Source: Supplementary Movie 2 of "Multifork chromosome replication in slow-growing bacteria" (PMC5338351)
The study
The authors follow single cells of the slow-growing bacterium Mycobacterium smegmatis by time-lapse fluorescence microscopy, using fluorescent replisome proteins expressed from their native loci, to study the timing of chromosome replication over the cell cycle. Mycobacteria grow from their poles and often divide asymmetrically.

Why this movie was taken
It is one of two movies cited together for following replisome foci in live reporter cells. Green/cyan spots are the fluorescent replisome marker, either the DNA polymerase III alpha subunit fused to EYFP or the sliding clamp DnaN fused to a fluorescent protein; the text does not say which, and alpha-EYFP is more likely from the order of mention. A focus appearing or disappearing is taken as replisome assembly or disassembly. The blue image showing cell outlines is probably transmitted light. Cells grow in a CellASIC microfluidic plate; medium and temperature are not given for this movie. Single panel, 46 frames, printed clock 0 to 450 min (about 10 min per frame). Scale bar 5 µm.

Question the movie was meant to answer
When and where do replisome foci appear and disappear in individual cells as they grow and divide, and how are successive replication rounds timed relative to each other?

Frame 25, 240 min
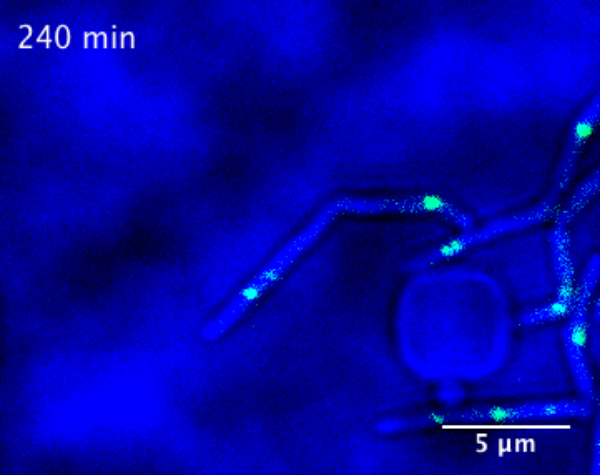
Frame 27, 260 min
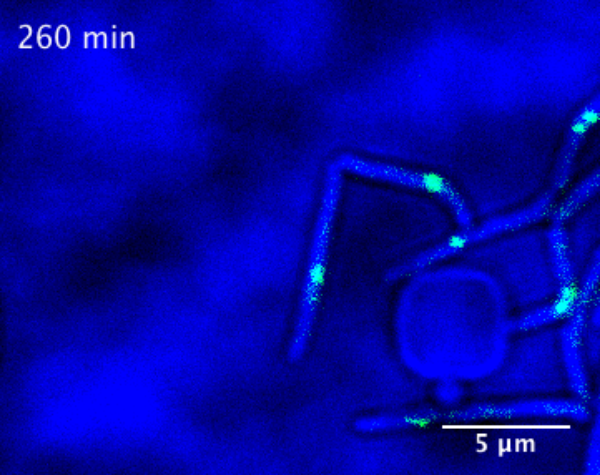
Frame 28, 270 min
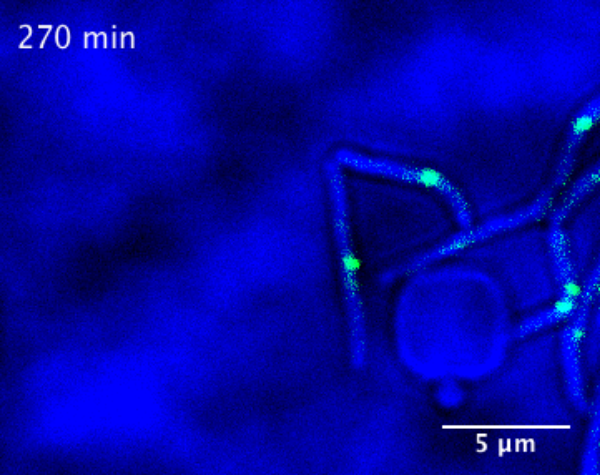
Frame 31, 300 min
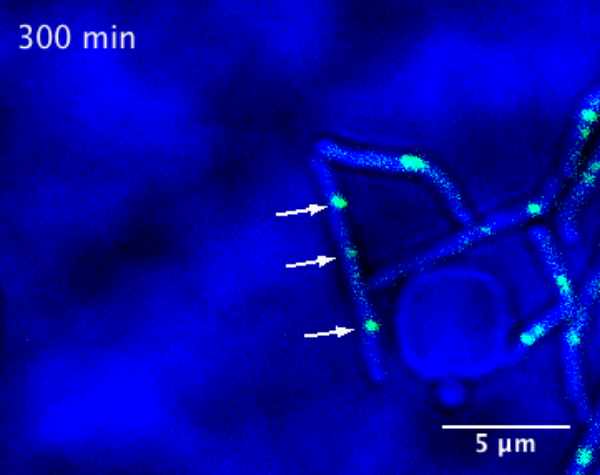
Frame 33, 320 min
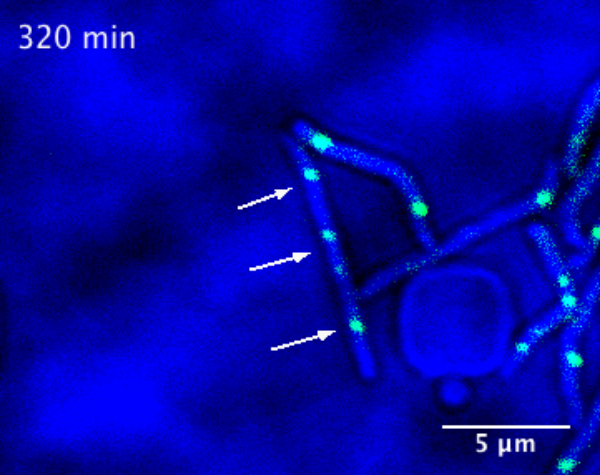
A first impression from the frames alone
The smaller, later-initiating sister divides first, while the larger, earlier-initiating sister fails to separate and reaches about 17 µm with four foci. Seen in frames: the sisters hinge apart at 230-240 min with arms of about 7 and 5 µm. The smaller shows two new foci by 320 min, hinges at about 360 min when about 10 µm long, and has a clear gap by 440 min. The larger shows new foci at 290 min and loses its old focus by 340 min, but has no proven separation by 450 min, when it holds four foci. Inference: the order of initiation and the order of division are reversed in this pair, so neither birth size, initiation time nor termination alone sets when the wall is cleaved. A finished but uncleaved septum is possible. This is a single pair.

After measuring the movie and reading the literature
Larger sister probably snaps too, 20–30 minutes later
In this one pair the smaller sister cell does snap first, but the larger sister, reported as failing to divide, probably snaps at a mid-body hinge about 20 to 30 minutes later, although no stain proves that its dividing wall is complete.

First, what cannot be tested: the movie has no membrane or septum label, so whether the larger cell completed a dividing wall is inferred from shape. Everything rests on one sister pair.

The first reader saw the smaller of two sister mycobacteria re-start replication later yet divide first, while the larger reached 17 µm undivided. The first half holds in 1 of 1 pair. The second half probably does not.

The sisters hinge apart at 230-240 min. New foci are clear in the larger at 290 and in the smaller at 320 min. The smaller refolds at 340-350 min, is sharply kinked by 360, and shows a notch or gap from about 400-440 min.

The larger cell is straight at 370 min and has a 25° kink at 380 min, at about 0.42 of its 12.9 µm. A kink is present in 8 of 8 later frames. At 450 min two foci lie on each side. The 17 µm is best read as two cells of about 7 and 10 µm end to end. The one Movie 1 hinge that I measured has the same shallow, local angle for its first 50 min, and a free end appears only some 100 min later. The source itself times division by snapping.

Several results speak against this. The smaller cell held a 41-51° bend at 270-330 min that was not its division site and later reversed, so bends in undivided cells occur here. It was rounder than the larger cell's kink, but the measures nearly overlap. The smaller cell's gap followed its hinge by 50-90 min, while the larger has none after 70. A cytoplasmic-fluorescence test showed no consistent step, though it could not show known boundaries either. In favour, the kink bulges towards the smaller cell, so that cell's corner did not push it out. I put a passive bend at 17% and a true block at 12%.

The remaining lag is 20-30 min. The foci at 290 and 320 min belong to the next round, so they are the wrong events to compare with this division. The preceding round was running in both cells by 190-200 min; its focus is lost at about 310-320 in the smaller and about 340 in the larger, each 30-40 min before its hinge. Order is thus unreversed in this pair; cause is untested. Overlapping rounds are the source's own finding, and early re-initiation in large-born cells and scatter in division time are published. It should rank low.

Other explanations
1. Passive bend of an undivided L (by flow, adhesion to S, or growth pressure), about 17%.
For: S held a 41-51° bend for at least 60 min without dividing there; L's upper arm lies alongside S; no gap at 70 min.
Against: appearance within one frame; turn concentrated within about 1 µm; site between the foci; length 12.2-12.9 µm, near the mother's at-least 12.8 µm at her hinge; apex bulging towards S, which excludes a simple push by S's corner.

2. L truly blocked or delayed in division, the first reader's claim. It needs rival 1 to be true, and also a delay beyond normal scatter. About 12%, included within rival 1.

3. Septum already complete in L before S hinges, with only wall cleavage ordered S first. Untestable without a dye; compatible with the best explanation.

4. Geometry. Lengths carry about ±0.3-0.5 µm and S's far end is hidden, so birth sizes may be closer than stated. Hinge order is unaffected.

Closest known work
Nearest: PMC5338351 (source, opened). Same movie, multifork overlap, snapping as the division mark. Left as new: only the sister timing of one pair.

PMC5871693 (opened in part): M. smegmatis review. Larger old-pole 'accelerator' sisters; re-initiation before division (E period) more frequent and longer in cells born large; D period relatively constant; division after a constant length increment from initiation. Same: L is larger and re-initiates well before its hinge. Differs: no sister pair with the smaller hinging first.

PMC5506092 (opened in part): interdivision time only weakly negatively correlated with birth length (r = -0.354). Same: scatter allows a small cell to divide first. Differs: no replisome marker.

PMC3438161 (opened in part): separation about 160 min after the septal PBP1a spot condensed (n = 10). Same: visible separation lags septation. Differs: septal label.

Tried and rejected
- Cytoplasmic-haze step across the L kink: no consistent step. It did not support my reading, but it is also not validated, because display clipping hides the haze at known boundaries.
- Transmitted-light step across the L kink: confounded by S's halo and focal tilt.
- First maximum-bend measure: confounded by L's bent tip; replaced by the two-segment fit and a local-turn measure.
- Local/arm turn ratio as a classifier of hinge versus passive bend: only partly separates them, since L's 0.86-1.26 touches S's passive 0.62-0.86.
- Simple push of L by S's corner: rejected by the direction of the bulge.
- Sister-pair scoring in Movie 1: crowding and unclear focus assignment; no count claimed.
- Searches for the original V-snapping, parallel-adder and single-cell replication papers did not return them.

